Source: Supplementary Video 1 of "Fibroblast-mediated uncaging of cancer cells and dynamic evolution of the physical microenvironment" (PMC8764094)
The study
The authors embed human MDA-MB-231 breast cancer cells, alone or mixed with primary normal human lung fibroblasts, in 3D collagen I gels (2 mg/mL). They film the cells by confocal time-lapse to ask how fibroblasts and matrix metalloproteinases affect the tumor cells and the surrounding matrix.

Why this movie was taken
It is an example of the co-culture, used to look at tumor cells and fibroblasts together in the same gel. Single two-colour panel: MDA-MB-231 cells are green (the paper's cells carry Lifeact-GFP, an actin label); fibroblasts are red (the red label is not specified). The collagen is not shown. Imaged on a Leica SP8 confocal, with a 20x objective for migration studies. Scale bar 50 µm. The movie has 241 frames; no clock is printed, and the frame interval, the day of culture, the cell ratio and any drug treatment are not stated for this movie.

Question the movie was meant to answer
How do the tumor cells behave over time in the gel, and how does this relate to where the fibroblasts are?

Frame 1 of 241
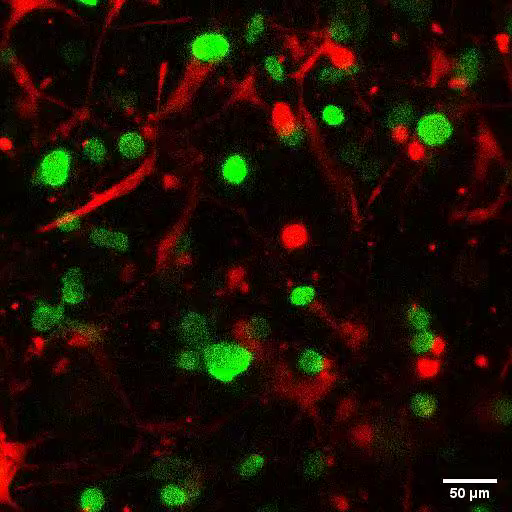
Two human cell types share a collagen I gel here: MDA-MB-231 breast cancer cells, reported by Lifeact-GFP, and labelled lung fibroblasts. Fibroblasts normally grip collagen through integrins, pull on it with actomyosin, and remodel it by secreting matrix and proteases, including matrix metalloproteinases. In other 3D gels, MDA-MB-231 cells either elongate and open a path by proteolysis, or stay rounded and squeeze through existing pores. The experiment asks whether fibroblasts, by altering the matrix or by signalling, change which of these the tumor cells do and where they go.

At the start, the two populations are in contrasting states. Many fibroblasts are already spread and polarised, with tapered, branching processes reaching 100 µm or more, so they have engaged the collagen. Most tumor cells are rounded or oval, roughly 20–40 µm across, without obvious long protrusions; Lifeact fills each body too evenly to resolve a cortex. They are mostly single, with a few pairs that could be daughters or just neighbours. Several lie against fibroblasts, one at the end of a thick process, though overlap may reflect depth rather than contact. The small round fibroblast-label bodies are probably unspread cells, fragments or processes cut in cross-section. One frame cannot show whether the rounded tumor cells are stationary or moving amoeboidly.

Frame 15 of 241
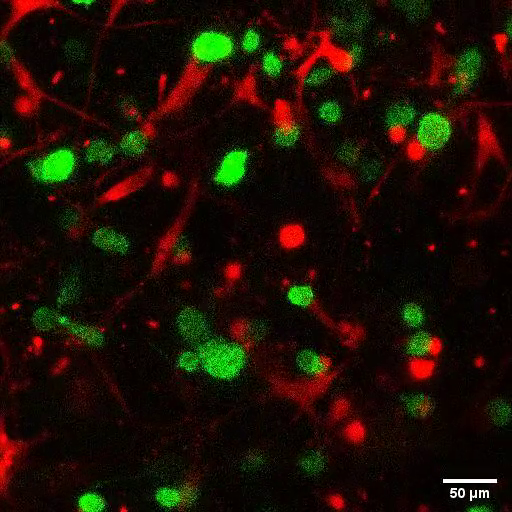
The fibroblasts are actively reshaping, while most tumor cells stay within about a cell diameter of where they began. One spindle fibroblast pulls in one end: its length in the plane roughly halves, from about 125 to 60 µm, while its opposite end holds and its body thickens. This probably reflects adhesion release at that end followed by actomyosin contraction. Tilting out of the plane could add to it, because a long process of the branched fibroblast fades to a compact remnant and the lower-left fibroblast and several tumor cells near it dim together, as if part of the gel is shifting in depth. The tumor cell overlapping the lost tip is not dragged along and only dims, so any contact was weak or merely apparent.

A few tumor cells begin to deform. One well away from the spread fibroblasts turns from round to angular, consistent with local protrusion against the collagen. In a small cluster, an elongated tumor-cell profile sharpens beside a rounded one, with a Lifeact-rich spot where they meet: probably an actin-dense neck or cell–cell contact. Nothing yet shows tumor cells moving toward or along fibroblasts.

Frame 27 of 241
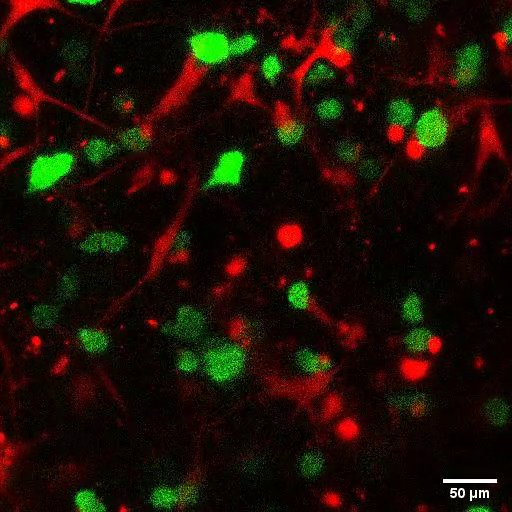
More tumor cells are now breaking out of the rounded state, mainly by changing shape in place. The angular cell draws its lower side into a taper late in the interval, probably an actin-driven protrusion gripping collagen. It points toward the tip of a spindle fibroblast, but one case cannot show guidance. Near the top, a small round tumor cell elongates and comes to abut or overlap a larger tumor cell, so not every shape change is directed at fibroblasts.

In the left cluster, the elongated tumor cell steadily shortens from about 50 to 27 µm, drawing its Lifeact-rich end away from its neighbour. That spot therefore belonged to this cell's tip, probably a contracting rear, rather than a lasting junction. Another tumor cell lengthens to about 45 µm and becomes two-lobed; cytokinesis, squeezing through a pore or two overlapping cells all remain possible.

The fibroblast that shortened earlier keeps dimming, which favours movement out of the plane as part of its change.

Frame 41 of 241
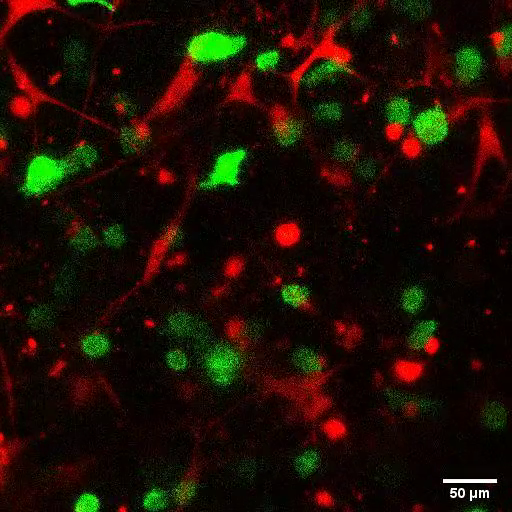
Tumor cells are still mostly remodelling in place, but one event now resolves. The two-lobed profile pinches at its middle and parts into two bodies, their centres about 27 µm apart. This fits late cytokinesis, in which an actomyosin ring closes between daughters, although two neighbours sliding apart remain possible because chromosomes are not labelled. A single cell squeezing through a pore is now unlikely.

The angular tumor cell keeps and thickens its taper and gains further corners while its body barely moves. It is probably anchored at several collagen sites without the net traction or rear release needed to advance. At the branched fibroblast, tumor-cell signal that had lain against the far side of its body crosses over that body around mid-interval. It then runs on from the tumor cell resting in the crook of one arm, giving a curved profile of about 50 µm. This is therefore probably two tumor cells, one of them moving over, under or along the fibroblast; contact is unproven.

Tumor cells also meet each other: the bright left cell broadens toward a neighbour until they adjoin, and the small body near the top becomes continuous with the larger one, by overlap, contact or retraction of a lobe.

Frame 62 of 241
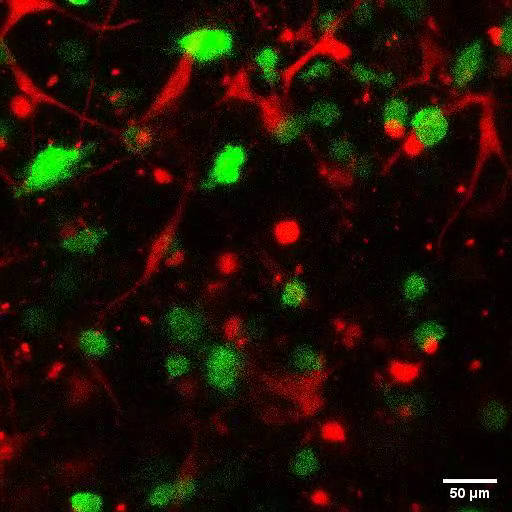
Tumor cells are now gaining and losing polarity while fibroblast processes persist. The bright left cell changes most: it draws out into a spindle, with a taper at one end and fine spikes at the other. These are probably actin-rich protrusions probing collagen. The spindle covers its dim neighbour and runs roughly parallel to a nearby fibroblast process, perhaps along shared fibre alignment, but collagen is not shown. The angular cell instead withdraws its upper corner early and becomes compact, keeping a weak taper, so its earlier protrusions did not produce lasting traction.

The two bodies that had parted quickly rejoin into one irregular profile. My cytokinesis reading is therefore weaker; one cell with an out-of-plane neck, or two cells re-contacting, fits equally well.

At the branched fibroblast, the curved tumor profile separates into two bodies, as expected of two cells. One stays in the crook of the arm. The other, which emerged past the fibroblast's body, stretches to about 40 µm along the line of a thin fibroblast process and moves about 20 µm outward, so one cell stays beside the fibroblast while its neighbour leaves. The rightmost fibroblast's lower process becomes visible farther along, through extension or a shift into focus.

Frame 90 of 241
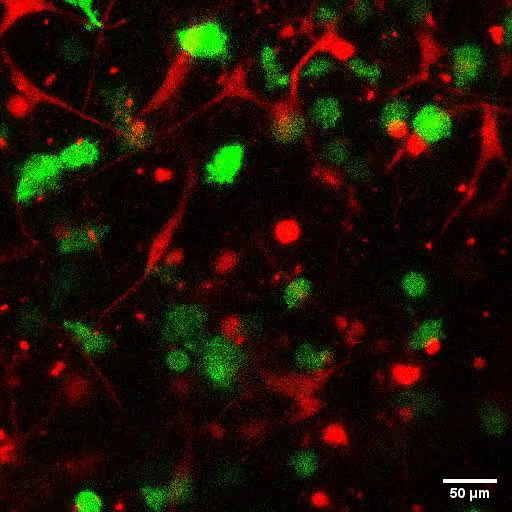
Tumor cells keep switching between compact and elongated shapes, mostly without net travel. The bright left spindle resolves late into two adjoining lobes, their centres about 40 µm apart. My single-spindle reading is therefore less secure: two overlapping cells may have slid apart, though constriction at a pore or division remains possible. The angular cell lengthens its taper midway, then withdraws it and rounds up, repeating a protrusion that probably failed to hold traction.

Three tumor cells newly polarise near fibroblasts. The round cell below the spindle fibroblast's tip tapers over the middle of the interval, roughly in line with a thin fibroblast process. Between the upper fibroblasts, a compact cell stretches from about 35 to 45 µm and its lower end reaches the branched fibroblast's arm. At the top edge, a cell sends a narrow, Lifeact-rich extension about 40 µm into view, reaching crossing fibroblast processes. Shared collagen alignment or adhesion could guide them, but elongation elsewhere keeps this tentative.

The central fibroblast's long process gradually becomes clearer past the left tumor cells, through extension or refocusing.

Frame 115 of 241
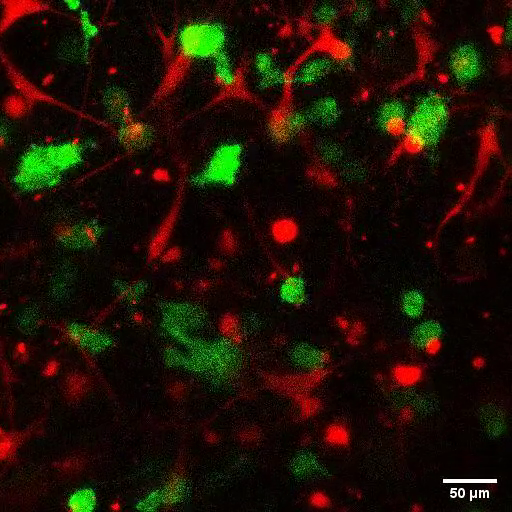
Several tumor cells now put out narrow protrusions toward or along fibroblasts. From the large cell at the end of the thick fibroblast process, a side extension appears early, grows to about 30 µm, reaches the neighbouring branched fibroblast by mid-interval and then thickens, while the body stays put. The elongated cell between them forks and sends a thin extension across the other branched fibroblast's arm, meeting the tumor cell in its crook. These look like actin-driven protrusions gripping collagen, the fibroblast or the other tumor cell, though contact is unproven. The outer cell that had left this fibroblast meanwhile moves back until it overlaps its body.

At the top edge, the polarised cell begins to migrate: its body follows the extension into view, led by a thin strand in line with a fibroblast process. A dim tumor profile also shifts roughly 35–40 µm along the spindle fibroblast's lower process as part of that process fades. It may be migrating along a shared track, or drifting in focus.

The angular cell extends, withdraws and re-extends its taper toward the spindle's upper process, still without advancing. The rounded cell near the rightmost fibroblast spreads to about 50 µm with short spikes. The bright left lobes shorten and merge, so my division reading weakens.

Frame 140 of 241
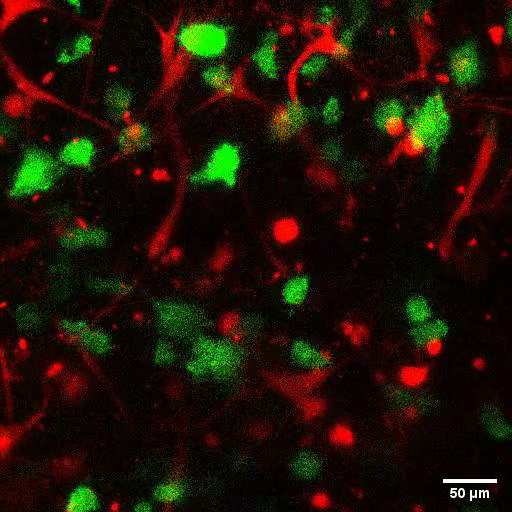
The polarised cell from the top edge is now truly migrating. Its leading strand curves away from the fibroblast process, and the body then shortens toward it, moving about 25 µm into the open gel. This is the expected sequence of protrusion, anchorage and rear retraction, and it does not follow the process. Some tumor signal stays at the edge, so a second cell or a shed rear is possible.

The bright left tumor cells separate. Their shared profile tapers toward a fibroblast process, narrows at a waist and parts late into two bodies about 40 µm apart, the smaller one rounding up. Given their repeated merging and splitting, two motile cells sliding past each other seem likelier than one division, though neither is proven.

The supposed side extension of the large tumor cell detaches early and persists as a separate body over the branched fibroblast, so it was probably a neighbouring cell, perhaps the small one that merged there earlier. The elongated cell withdraws its extension from across the other fibroblast's arm. The angular cell's taper briefly reaches the spindle's process, withdraws and re-forms, again without advance.

The rightmost fibroblast thickens along its lower process as its upper end fades, probably by forward flow of the cell body, or partly by refocusing.

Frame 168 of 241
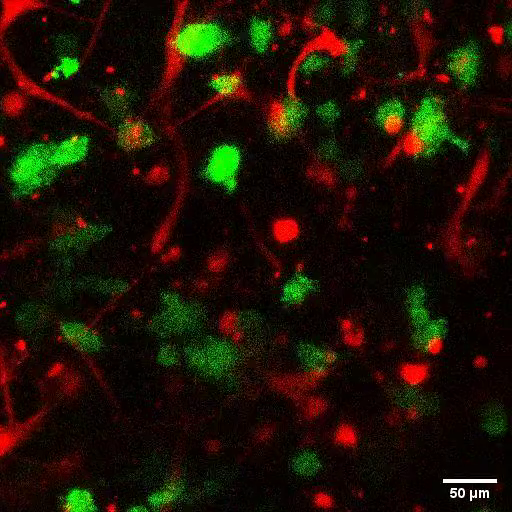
Most tumor cells still probe more than they travel, but two clearly move. The small bright cell from the top edge advances another 20 µm. About midway it puts a thin spike out ahead while its rear tapers, then it compacts and touches a fibroblast-label fragment with a small front lobe. It is crossing open gel away from the process it first followed. Between the upper branched fibroblasts, another tumor cell stretches, draws up its lower end and settles about 20 µm away, also as expected of protrusion, adhesion and rear retraction. Neither clearly follows a fibroblast.

The large spiky cell near the rightmost fibroblast replaces its downward spike with one about 20–25 µm long pointing toward that fibroblast, whose upper end is withdrawing. Attraction, shared collagen tension or chance could explain this. The fibroblast's lower end curls, then becomes broader and dimmer, probably partly leaving focus.

The bright left pair adjoins again early and ends in broad apposition, so the previous separation was transient; this supports two cells with changing contact rather than a division caught in progress. The angular cell loses its taper toward the spindle's process late and gains a small knob at another corner, still without advancing.

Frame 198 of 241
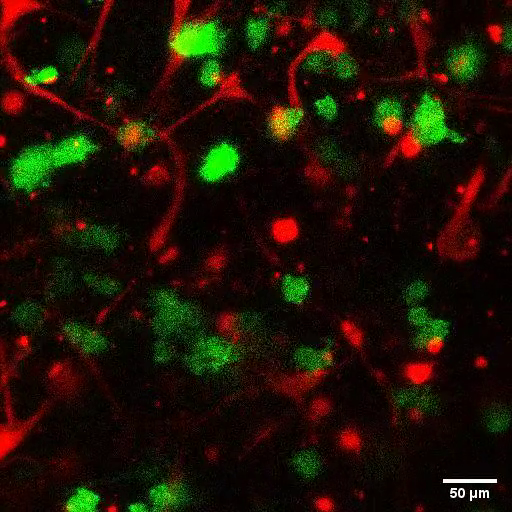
Tumor cells still cycle through protrusion and rounding, but the small bright cell near the top left keeps travelling. It throws branched lobes around a fibroblast-label fragment that had been lying still, draws its body over it, and moves roughly 20 µm in all until it tapers against a fibroblast process with the fragment on its edge. Protrusion, adhesion and rear retraction fit this; the fragment is gripped or perhaps being taken up. It is among the better cases of movement toward a fibroblast, though another tumor cell meanwhile shifts about 15 µm off a branched fibroblast's body, so there is no common direction. Toward the lower right, the chain of tumor profiles opens early and its end body rounds up.

The angular cell sends a taper toward the curved fibroblast process, then withdraws it by mid-interval and becomes oval, again without advance.

Fibroblasts remodel too. The rightmost one hooks its lower end, then fills it into a rounded lobe about 40 µm wide while its upper end withdraws. The lobe's clear outline weakens my loss-of-focus reading and favours cytoplasm flowing downward. A compact fibroblast-label body also elongates in line with a thin process, suggesting late polarisation or refocusing.

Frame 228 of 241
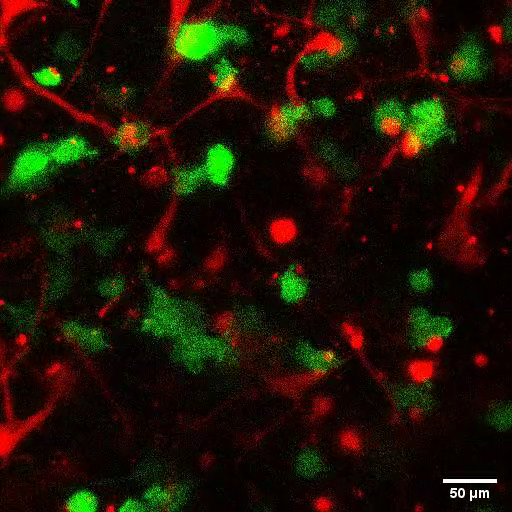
The angular tumor cell now makes its most substantial reach toward a fibroblast. A taper appears early and touches or overlaps the curved fibroblast process by mid-interval, then broadens into a lobe about 30 µm long, while the body stays put. Probably actin-driven protrusion came first and cytoplasm then flowed into an anchored front. Rear release has not followed, so this is not yet migration. The process dims and shifts slightly at the crossing, perhaps because it is pulled, displaced or out of focus.

Other encounters are mixed. The small tumor cell that left the branched fibroblast's body moves about 15 µm back onto it, suggesting local back-and-forth wandering. The small bright cell withdraws its taper from a process and rounds up; its captured fragment swings to the opposite edge, so the two are physically coupled. The large cell's fibroblast-directed spike is gone early.

Tumor cells also join each other. Near the top, the cell that had been moving stretches across to the large one. In the lower cluster, the dim upper cell and its larger neighbour close their gap by mid-interval into one band of about 90 µm, by contact or overlap, with a thin tip toward the spindle fibroblast. Approaches are therefore not specific to fibroblasts.

The rightmost fibroblast's lobe becomes angular and diffuse, through spreading or partial defocus.

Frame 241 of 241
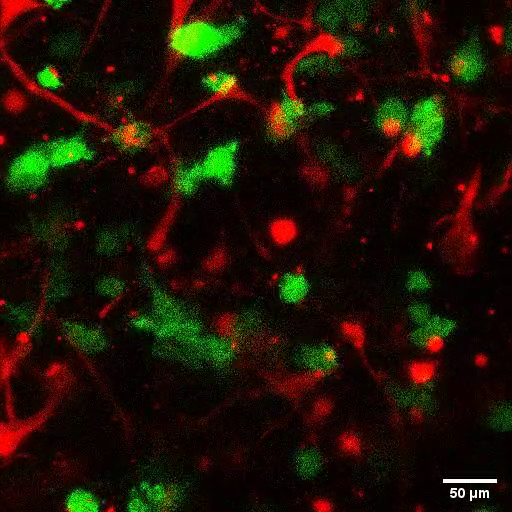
The angular tumor cell now pulls in two directions instead of advancing toward the fibroblast. Its lobe stays against the curved fibroblast process, while the opposite side, rounded at first, broadens and draws out a sharp corner pointing away, so the whole cell spans about 65 µm. Opposing adhesions on collagen, and perhaps on the fibroblast, probably balance its traction. What I had treated as the rear has become a second protrusive site, so polarity is not fixed.

Other tumor cells also reshape without lasting travel. The small bright cell briefly extends toward a thin fibroblast process, then rounds up. The one on the branched fibroblast's body flattens but stays there, and the left pair remains adjoined while one leading edge forks and broadens. The rightmost fibroblast's lobe rounds again and a thin curved side process becomes visible, by outgrowth or refocusing.

Overall, this movie shows a mixture: many tumor cells probe repeatedly in place, while a few truly migrate, one of them about 60 µm and partly through open gel. Some fibroblast encounters are prolonged, but there is no consistent migration toward fibroblasts, and movement does not need visible contact with one. Without a tumor-only comparison or visible collagen, it cannot by itself establish whether fibroblasts cause this behaviour.

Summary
Tumor cells and fibroblasts share a collagen gel, where actin-driven protrusion, adhesion and contraction must combine before a cell can travel. Frame intervals are unknown, so times are frame numbers. At frame 1 most MDA-MB-231 cells were rounded, whereas many fibroblasts were already spread with long processes. By frames 15–41 several tumor cells had become angular or elongated. From then on two behaviours coexisted. Many cells extended and withdrew tapers in place. The central angular cell shows this best: its body ended about 13 µm from its start, little more than the roughly 10 µm drift of the gel, although its whole span grew from about 27 to 65 µm. Protrusion there was not coupled to lasting rear release. Other cells migrated. One entered from the top edge, moved about 60 µm net (frames 118–200) and stopped beside a fibroblast process. Another moved about 40 µm between the upper fibroblasts (frames 133–207), and a dim profile shifted about 40 µm along a spindle fibroblast's process (frames 90–115). Fibroblasts kept many long processes but also remodelled: one spindle shortened early, and the rightmost fibroblast filled its lower end into a lobe while its upper end withdrew (frames 115–241).

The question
Partly answered. The tumor cells went from mostly rounded to a mix of rounded and protrusive shapes, and a minority travelled several tens of micrometres. Travel did not require visible contact with a fibroblast: the longest-moving cell crossed open gel before reaching a process. Some cells did extend along or toward fibroblasts, cross a fibroblast's body (frames 32–47) or stay beside one, such as the angular cell's lobe against a curved process (frames 228–241). Others left fibroblasts or joined tumor cells, so I saw no consistent direction. Contact is unproven at this depth resolution. In the paper's tumor-only gel (its Video 2), cells stayed in place, with net moves of 4 µm or less, and mostly round, while co-cultured cells there were branched and moving. An effect of fibroblasts acting through the gel or by soluble signals therefore fits, but this movie alone cannot show it, nor a role for metalloproteinases.

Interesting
1. The angular tumor cell ends with protrusions on opposite sides (frame 241) while another cell crosses the same gel. Strong adhesion could hold the first: in other collagen gels adherent MDA-MB-231 cells move little and amoeboid ones travel farthest (PMC6853323). A pore too small for its nucleus is the alternative. The contrast is clear, the cause a guess. Collagen reflection with a nuclear label, then metalloproteinase, integrin or myosin inhibition, would separate these.

2. The migrating cell captures a fibroblast-label fragment. The fragment lay still until the cell arrived, was surrounded by branched lobes (frames 168–186), then swung round the cell's edge with it (frames 198–210). I am confident the two are coupled, but not that the fragment is engulfed. High-resolution z-stacks with a lysosomal dye would test uptake.

3. Round fibroblast-label bodies differ in fate: the central one stays round throughout, while a compact group toward the lower right becomes a teardrop with a long, thin tail by about frame 198. Dead or detached cells could lie beside slowly spreading ones. Confidence is low, since the tail may have come into focus. A viability dye and volumetric tracking would tell.

